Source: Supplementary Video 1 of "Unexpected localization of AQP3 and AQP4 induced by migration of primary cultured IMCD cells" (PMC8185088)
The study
The authors grow primary inner medullary collecting duct (IMCD) cells from female Wistar rats on collagen type IV and ask how medium osmolality and the water channels AQP2, AQP3 and AQP4 relate to cell migration.

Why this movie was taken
It is one of four wound healing movies. A scratch was made in the cell layer with a 20 µl pipette tip, cells were washed, and serum-free, HEPES-buffered medium was added. Four conditions were tested: cells kept at 300 mosmol/kg, kept at 600, switched from 300 to 600, or switched from 600 to 300. The file does not say which condition this is. One field is shown in transmitted light, with no fluorescent marker; the scratch runs horizontally between an upper and a lower cell layer. Images were taken every 5 min for 15 h (180 frames). The scale bar is probably 150 µm, as in the matching figure.

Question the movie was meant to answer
Do the cells at the two wound borders move into the scratch over time at this osmolality, and if so, how and how fast?

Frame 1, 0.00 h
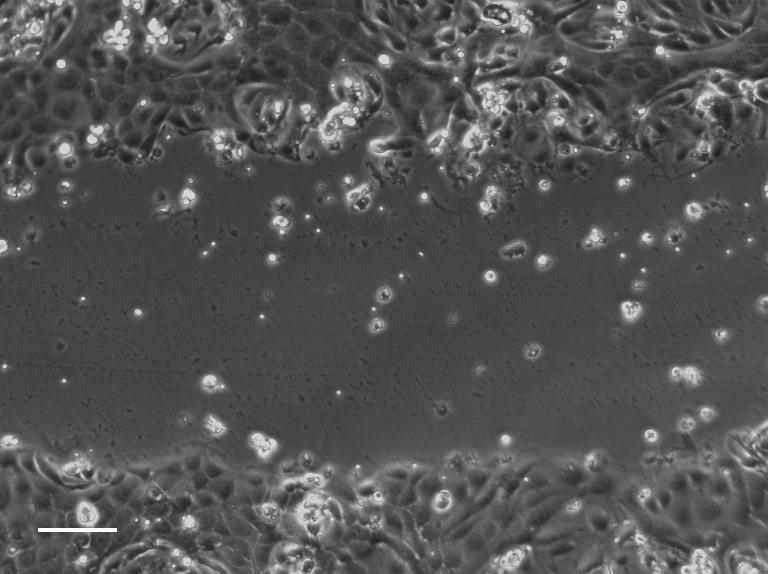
These are primary rat inner medullary collecting duct cells, the epithelium that reabsorbs water in the deep, hyperosmotic kidney medulla. In the duct, water enters through apical AQP2 and leaves through basolateral AQP3 and AQP4. In culture, high osmolality is known to help maintain AQP2, so moving cells between 300 and 600 mosmol/kg can change their volume at once and their water channel content more slowly. Both could affect migration, since protrusion depends on actin assembly, integrin grip on collagen IV and probably local water flow. The scratch gives the border cells a free edge, and serum-free medium limits growth factor stimulation. The condition here is not stated.

The epithelium has just been wounded and has not visibly begun to respond. Polygonal cells still pack together behind both borders, with patches of elongated, swirling cells, so the culture is not a uniform sheet. The gap is roughly 550–600 µm wide if the bar is 150 µm. The upper border is ragged: some cells are bright and curled back, and granular remnants, probably of torn cells, lie in front of them. Rounded cells and fragments dot the bare surface. I see no clear broad lamellipodia at either border, so this is the baseline for measuring advance.

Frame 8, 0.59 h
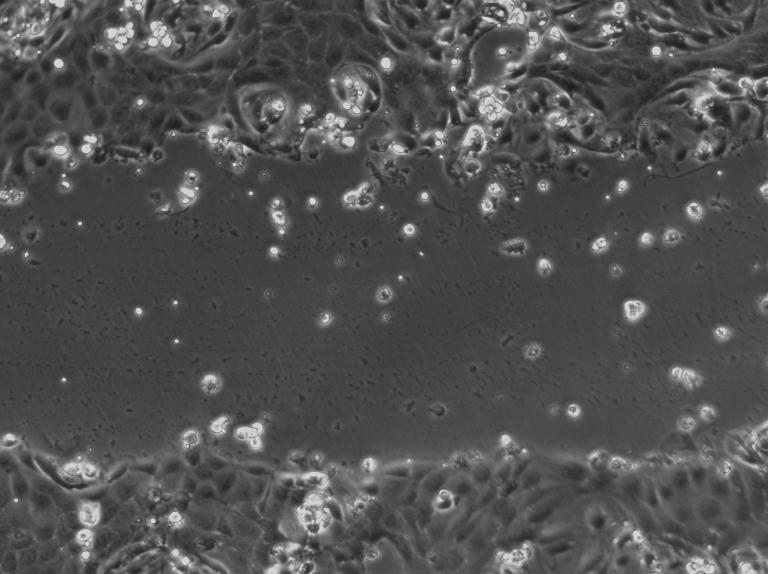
The epithelium is mainly readjusting mechanically, and its two borders already behave differently. Behind the upper border, cells pull apart and expose a smooth area about 100 µm across. It is open within the first 5 min and then widens more slowly, as expected if the scratch released tension in a sheet held by actomyosin and weakly attached there. Osmotic shrinkage could add to this, but one local opening cannot identify the condition. A fluid-filled dome, which collecting duct epithelia can form, is less likely because the area matches the bare scratch and has bright, drawn-back margins.

At the upper border, some curled cells collapse into compact, rounded clusters, probably damaged cells losing their grip. The lower border cells flatten, and parts of that edge ease roughly 10–20 µm into the scratch, which looks like early spreading onto the freed collagen IV without broad lamellipodia. Loose cells shift over minutes without visible protrusions, so they are probably drifting or rolling rather than migrating to close the wound.

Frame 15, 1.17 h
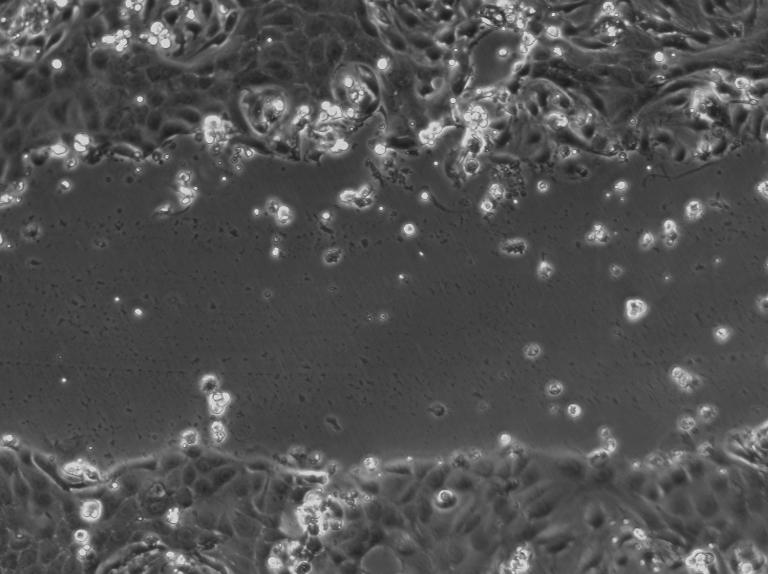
The epithelium loses cells at its upper border while its lower border spreads slightly, so about 70 min after the first frame the two sides are no longer equivalent. Lower border cells flatten further, and cells just behind the edge have shifted up to about 25 µm toward the scratch in places. The edge moves as a smooth, low front without broad lamellipodia, more like relaxation and spreading of attached cells than vigorous crawling. The opening behind the upper border keeps nearly the same size, so most of the tension there has probably been released or is now balanced by adhesion.

Retraction continues locally. Cells near the middle of the upper border draw into compact bright clumps and leave smooth substrate where they had been, which suggests injured or poorly anchored cells losing their grip on collagen IV while their cortex contracts. Deeper in the lower layer, a smooth patch with a bright rim that was already present early in the movie becomes evenly round; it could be a small tear or a fluid-filled dome.

In the scratch, a loose cluster turns and shifts as a unit against a stationary cell, while another cell that had stayed put vanishes within 5 min. Both fit passive movement or detachment, not crawling.

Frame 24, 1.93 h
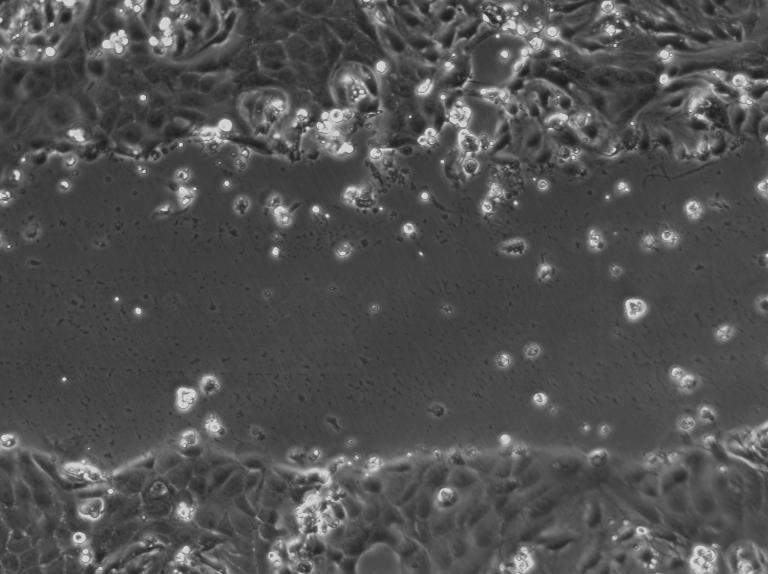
The epithelium loses weakly held cells at the upper border while the lower border keeps inching forward: almost two hours in, cells behind several parts of the lower edge have shifted roughly 15–30 µm toward the scratch, still without broad lamellipodia. Between the upper border and the existing opening, cells draw into a chain of rounded clumps and a second patch of smooth substrate opens. The earlier reading that tension there was mostly spent now seems too strong. Cortical contraction is probably still outpulling adhesion to collagen IV locally.

Elsewhere along the upper border, several bright rounded cells disappear or become less prominent, leaving a cleaner edge that makes no consistent advance. The lower layer stays coherent, and its smooth round area persists without settling whether it is a tear or a dome.

In the scratch, one cell jumps about 110 µm within 5 min and then stays put. Another catches briefly beside it, then is carried roughly 350 µm in about 15 min toward the upper border. That is far too fast for epithelial crawling, so medium flow is probably carrying them until they catch on the substrate.

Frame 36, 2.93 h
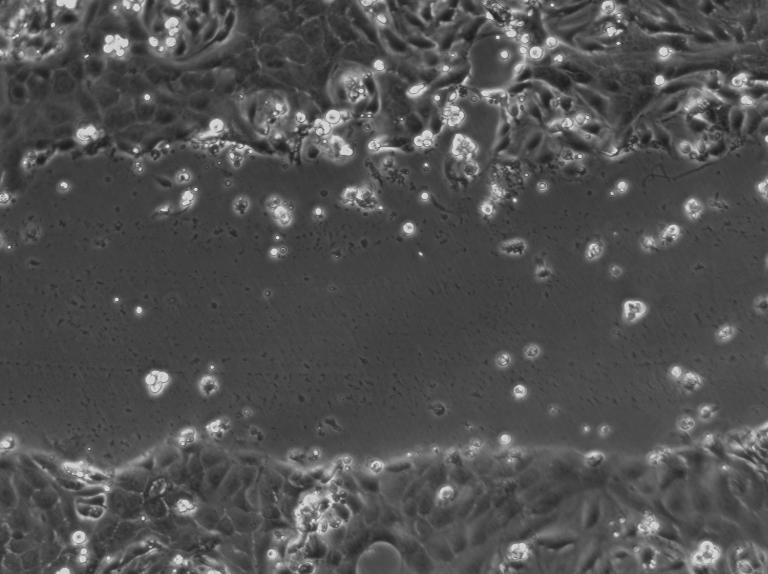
The epithelium is closing the wound only marginally, and only from below. Almost three hours in, much of the lower border has moved about 10–30 µm, locally more, into the scratch as its cells flatten, but this early advance is now slowing. The upper border makes no consistent advance. Initial spreading of cells released by the scratch would give such a brief advance; sustained migration would not be expected to fade so soon. Serum-free medium, edge damage and cell volume adjustment could all limit it, and the frames do not separate them.

Behind the upper border, the chain of rounded clumps gathers into fewer, tighter masses. The second bare patch persists, separated from the older opening by a thin bright strand that is probably under tension. The smooth round area in the lower layer acquires a crisper outline, which is compatible with a dome but does not exclude a tear.

In the scratch, the compact cluster moves about 60 µm away from its stationary neighbour while turning, without visible protrusions. Rolling or drift therefore remains more likely than crawling. Another rounded cell disappears within 10 min, probably by detaching.

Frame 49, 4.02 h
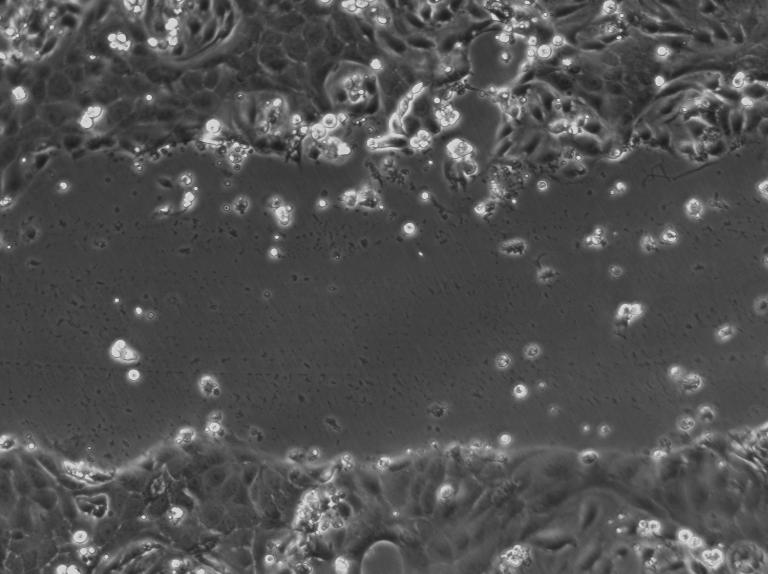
The epithelium still loses tissue at its upper border, while the early advance of its lower border has slowed to a few micrometres over the interval at most sites. Behind the middle of the upper border, next to the earlier bare patches, another group of cells draws up into thick, bright strands. The change is gradual at first, then obvious between about 3.5 and 3.85 h. Neighbouring tears have probably left these cells with fewer anchors, so actomyosin contraction peels them off collagen IV.

At the far left of the upper border, an oblique cell edge becomes more distinct and may reach slightly farther into the gap. This could be the first local spreading on that side, but it needs to persist and advance. The rest of the upper border stays in place, and the smooth round area in the lower layer barely changes.

The loose cluster in the scratch moves steadily, roughly 85 µm in 1.1 h, while turning, and a rounded cell at its side separates from it. Such steady motion makes active movement harder to exclude, but without visible protrusions, rolling or slow drift still seems likelier.

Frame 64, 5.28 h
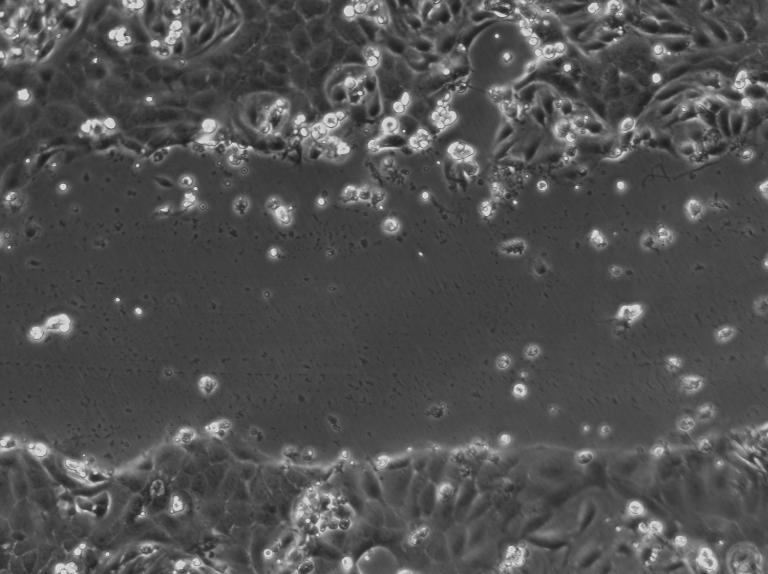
Past five hours, the epithelium has almost stalled: the lower border holds its early gain and adds only a few micrometres at most sites, and the oblique edge at the far left of the upper border has not extended measurably. Behind the upper border, the thick strands of drawn-up cells break into a string of separate rounded cells. The strands' last contacts probably failed as contraction continued after grip on collagen IV was lost.

In contrast, an isolated clump of cells in the scratch, toward the right, now protrudes: a flat dark margin appears beneath it and fine processes reach out along the substrate by about 5 h. The bared surface therefore still supports attachment and protrusion.

In the lower layer, the smooth round area becomes smaller and more angular. Neighbours may be spreading into a small tear, or a fluid-filled dome may be partly deflating; shrinkage fits both.

The loose cluster travels about 140 µm, fastest around 4.2–4.4 h, then nearly stalls. The rounded cell left behind stays put until about 4.86 h, then moves roughly 200 µm in 25 min and ends beside the cluster. That is much too fast for epithelial crawling, which strengthens passive transport by medium flow with intermittent sticking.

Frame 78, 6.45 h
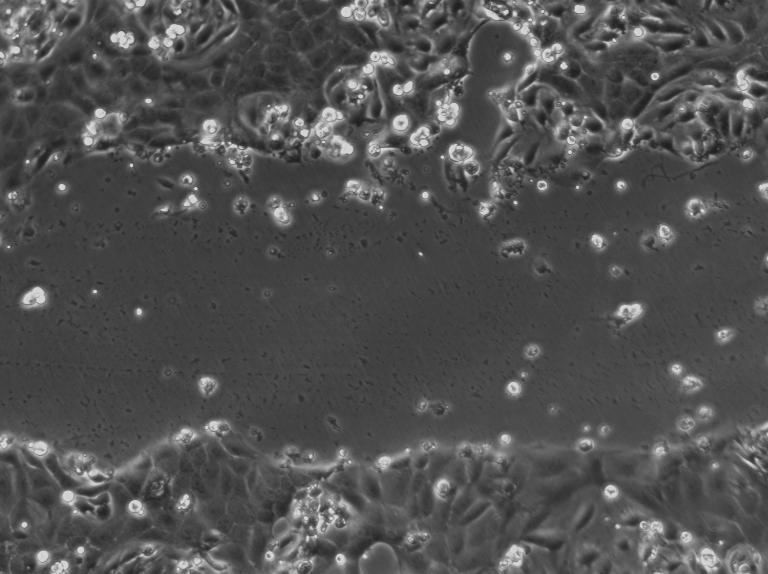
The epithelium now loses cells from the more intact lower layer too, while its borders add little ground. Just behind the lower border, two cells turn bright and irregular within about 10 min, then contract into compact spheres by about 5.9 h. Neither divides visibly in the following half hour, so apoptotic rounding and extrusion looks likelier than mitosis, although there is no death marker. Serum deprivation or osmotic stress could contribute. Their neighbours stay attached, so this looks like individual cell loss rather than another tear.

In the upper layer, the strand between the two bare patches, by now a fine thread, disappears at about 5.8–5.9 h. The patches join into one continuous channel open to the scratch, so this part of the layer is now split. Failure of a last, stretched cell remnant or retraction fibre under contraction would explain it.

The smooth area in the lower layer becomes rounder again, favouring a fluctuating fluid-filled dome over the steady closure of a tear.

In the scratch, the cluster's companion cell leaves it within 10 min. The cluster then drifts about 60 µm, mostly after 5.87 h, and a small fragment nearby moves in the same direction at about 5.9–6.0 h. Shared movement with debris further supports medium flow; firmly stuck cells beside them do not move.

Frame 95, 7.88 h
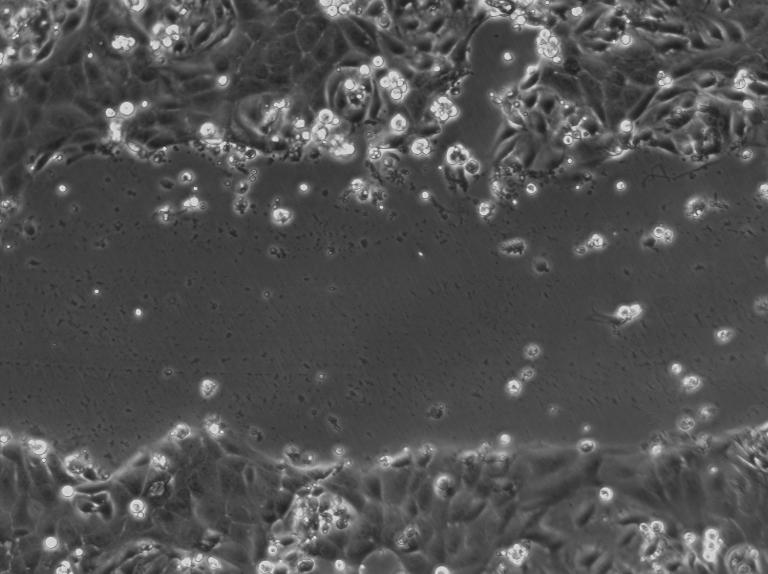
The epithelium still sheds cells without closing the wound, and halfway through the movie its advance is limited to the lower border's early gain of a few tens of micrometres and slow spreading at one part of the upper border. There, right of the channel, flat cells begin to push their margin over the granular remnants in front of them. Just behind the left part of the upper border, a group of cells brightens by 6.70 h and contracts by about 7.2 h into a compact column of spheres, then changes little. Unlike the earlier tears, this loss exposes no obvious bare substrate; flat neighbours appear to occupy the vacated area. They may be spreading beneath dying cells as they are squeezed out.

Farther back in the same layer, one cell rounds up at about 7.4–7.6 h; it could be dying or entering mitosis. In the scratch, a small elongated cell or fragment also rounds up by 7.2 h, suggesting weakening grip on collagen IV. The isolated clump toward the right does the opposite: its fine processes reach about 60 µm along the substrate by 7.88 h.

The drifting cluster turns and leaves the field by 7.2 h, while attached cells stay put, again consistent with passive transport.

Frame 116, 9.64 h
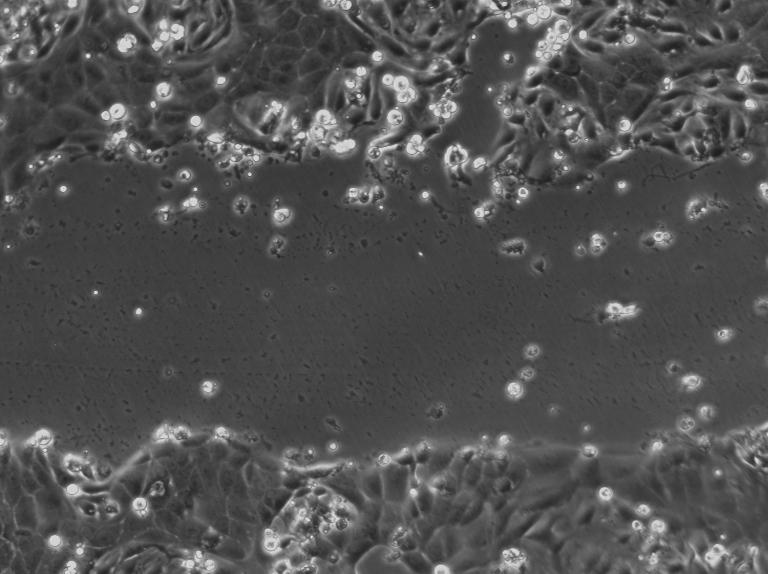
The epithelium keeps losing cells along most of its upper border, but part of that border is now spreading. Right of the channel in the upper layer, flat, fan-shaped cells push their margin roughly 20–30 µm toward the scratch between about 7.9 and 9.6 h and sweep granular remnants ahead of them. This is slow, local protrusion; the rest of the upper edge stays put. The polygonal cells behind both edges remain packed together, so the poor closure does not reflect general collapse.

Along the left-centre of the upper border, small round bodies accumulate, especially from about 9 h, suggesting cells blebbing or breaking up, though apoptosis cannot be confirmed without a marker. Beside the old opening, the compact clump becomes a longer row of spheres, but the bare patch does not clearly enlarge.

Behind the left part of the upper border, two touching spheres at 9.39 h lie about 85 µm apart by 9.64 h. One comes away within a single 5 min step, so rolling or drift explains this better than division. In the scratch, the clump with processes begins to elongate.

The smooth area in the lower layer broadens and turns angular again. Its fluctuation still fits a dome, but does not exclude a tear pulled by its neighbours.

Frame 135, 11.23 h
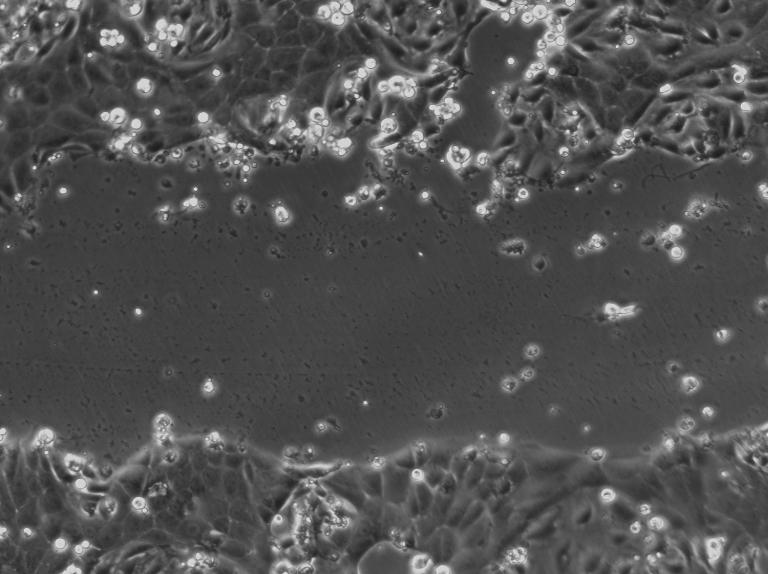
The epithelium is losing grip in some places and holding or gaining ground in others. Right of the channel in the upper layer, the flat spreading cells finish an advance that totals about 40 µm since around 6 h, then slow; elsewhere the borders make no clear further advance. A rounded group of cells in the lower layer, beside the fluctuating smooth area, becomes less compact from about 10.1 h. By the end it is a narrower, irregular mass with bright strands, and a second smooth, round-edged space lies along its side. Its cells are probably detaching and contracting, though fluid collecting beneath them would also lift them. The first smooth area regains a rounder outline, again favouring a fluid-filled dome, though not proving one.

Rounded cells stack at the left part of the lower border and project into the scratch. They show no spreading, so this is not edge advance. In the scratch, the clump toward the right is now clearly elongated and stays anchored. A two-part body loses most of its bulk by 9.89 h, and rounded cells appear beside an attached one between 10.98 and 11.23 h, one of them within a single 5 min step. Detachment and recapture of drifting cells fit these sudden changes better than crawling; division could add cells, but is not seen directly.

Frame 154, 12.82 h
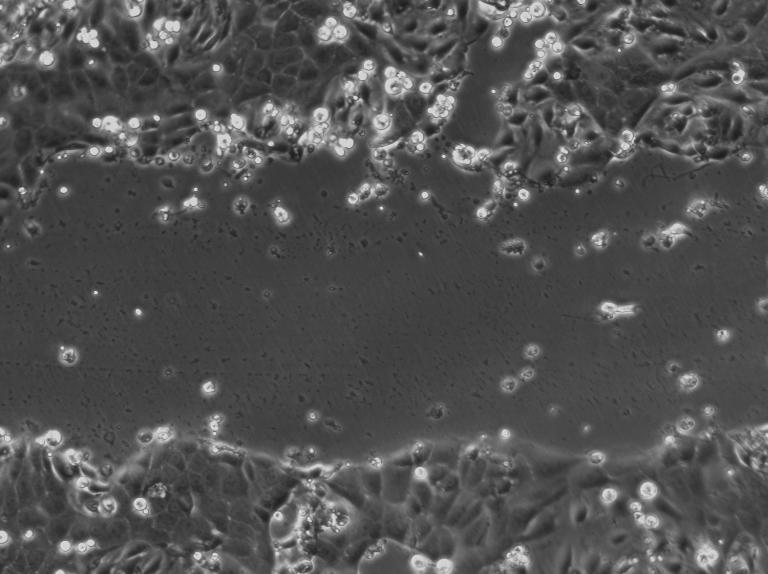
The epithelium at the left-centre of the upper border is now straining along its edge rather than advancing. From about 12.07 h, cells between two clumps of rounded cells are drawn into slender, parallel shapes along the border, and after 12.32 h more cells beside them turn bright and round. Actomyosin tension passed through the remaining junctions probably stretches well-anchored cells while pulling weak ones free; active elongation is also possible. Neither border clearly advances further in this interval.

The lower border's projecting stack of rounded cells breaks up at about 11.5 h: its outermost cell comes away and is carried roughly 110 µm across the scratch within about 15 min, while the others settle on the edge. This confirms that the stack was not edge advance and shows how weakly its cells were held. Beside the fluctuating smooth area, the space next to the detaching group widens, either vacated substrate or a small fluid-filled dome.

A rounded cell on top of the upper layer travels about 200 µm, mostly within 50 min, and the cell shed from the stack drifts a little farther and lodges by about 12 h. Both fit passive transport. In the scratch, rounded cells beside an attached one merge into an elongated body by 11.73 h, perhaps through re-adhesion, but it does not migrate.

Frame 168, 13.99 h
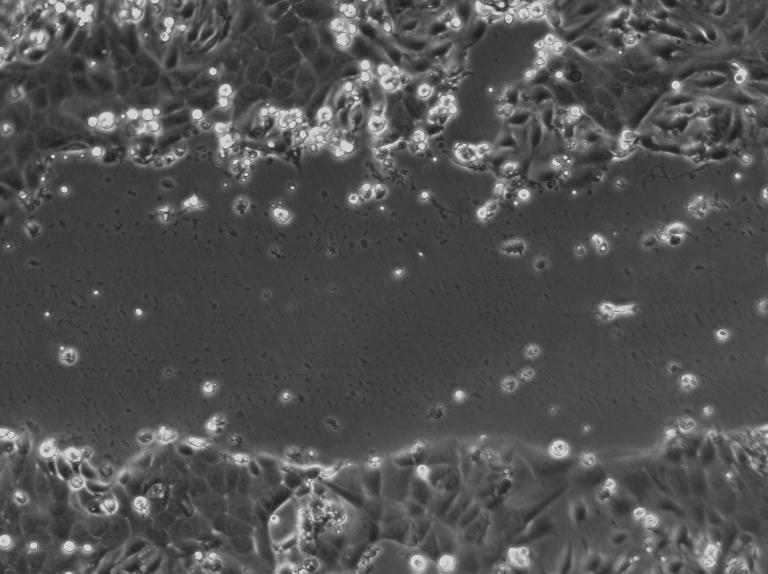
The epithelium keeps shedding its upper edge under tension, and neither border clearly advances in this interval. At the left-centre of the upper border, an elongated cell draws into a sphere by 13.24 h. Beside it, two rounded cells stay joined by a slender strand from about 13.24 to 13.58 h. By 13.83 h the strand is gone: its material has drawn into the neighbouring clump, and the larger sphere has come free and moves back over the layer. Contraction breaking a last retraction fibre or junction would explain this. The parallel, slender cells persist, so this stretch still carries load.

A dark cell at the same edge extends a pointed process about 25–30 µm into the scratch by 13.24–13.41 h and then holds it. This may be a small protrusion, but no neighbours follow.

Over the lower layer, a large rounded cell probably moves about 190 µm, mostly by 13.41 h, and stops at the border, consistent with rolling rather than crawling. Rounded bodies appearing in the scratch late in the interval also suggest drift.

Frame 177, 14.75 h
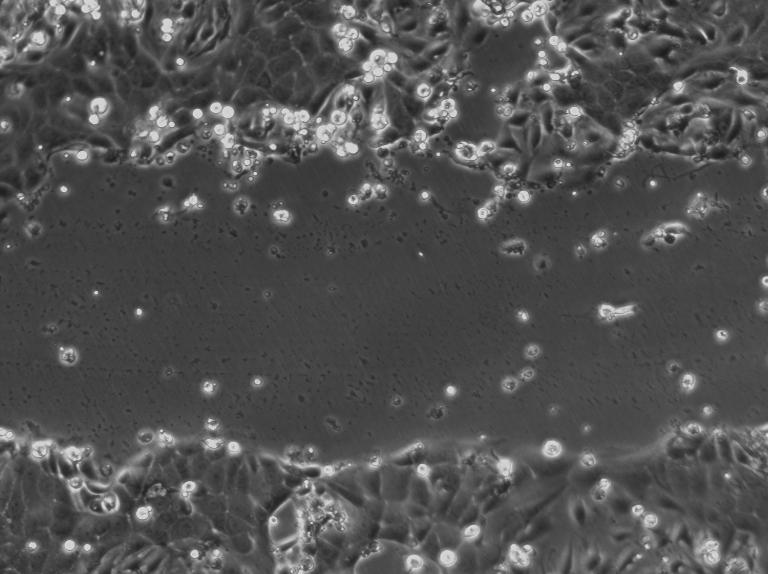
The epithelium is still losing cells at its upper edge without closing the wound: by 14.75 h the gap remains wide open, only a few tens of micrometres narrower in places than at the start. The pointed process reported earlier shortens by 14.25 h and is no longer distinct by 14.41 h, so it was a transient extension or stretched retraction fibre rather than the start of migration.

Near it, two bright rounded cells swing down and settle into the border's row of spheres by about 14.6 h, probably by rolling. A separate group to their left loses its compact outline by 14.75 h, and small bodies collect below the edge, consistent with cells breaking up.

In the scratch, near the right part of the upper border, the attached body formed from merged rounded cells stretches into one long, flatter shape by 14.41 h. Re-adhesion and spreading would explain this, and with the anchored clump that put out processes earlier it suggests that the substrate still supports attachment there. The stalled borders may therefore reflect a lack of coordinated protrusion or traction, but this movie cannot tie that to osmolality or aquaporins.

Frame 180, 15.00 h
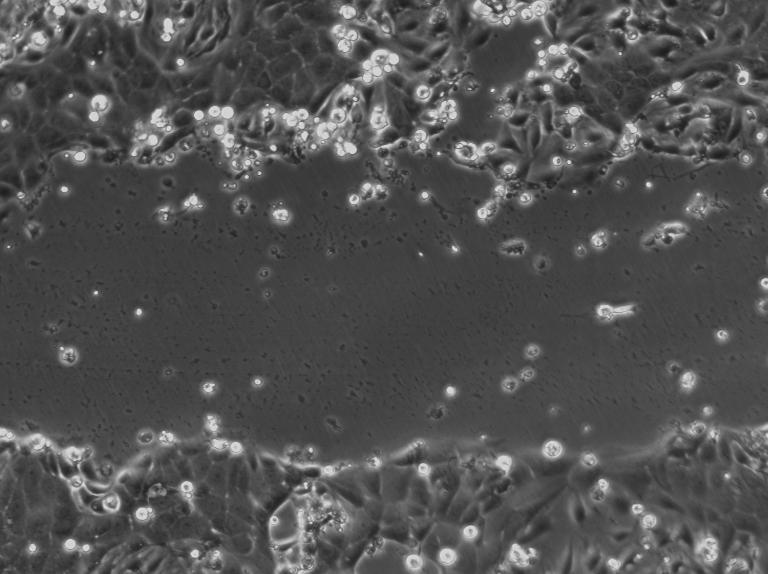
The epithelium finishes the movie with its wound open: neither border moves in these last minutes, and the gap is still well over 500 µm wide across most of the field. The net gain over 15 h is a few tens of micrometres, along much of the lower border and at the upper border right of the channel, so the answer here is failed closure with slight spreading, alongside cell loss in both layers. Packed polygonal cells persist behind the borders, so this is not wholesale death.

Beside the old opening in the upper layer, cells draw into a tighter rounded group by about 14.83 h, so detachment continues.

In the scratch, two small bodies travel in the same oblique direction. One covers about 190 µm, mostly by 14.92 h, then almost stops; the other goes about 350 µm at a steadier pace. An attached, elongated cell nearby stays put, which strongly supports medium flow over crawling. Osmolality, serum withdrawal or scratch damage could each underlie the failed closure; the movie cannot separate them.

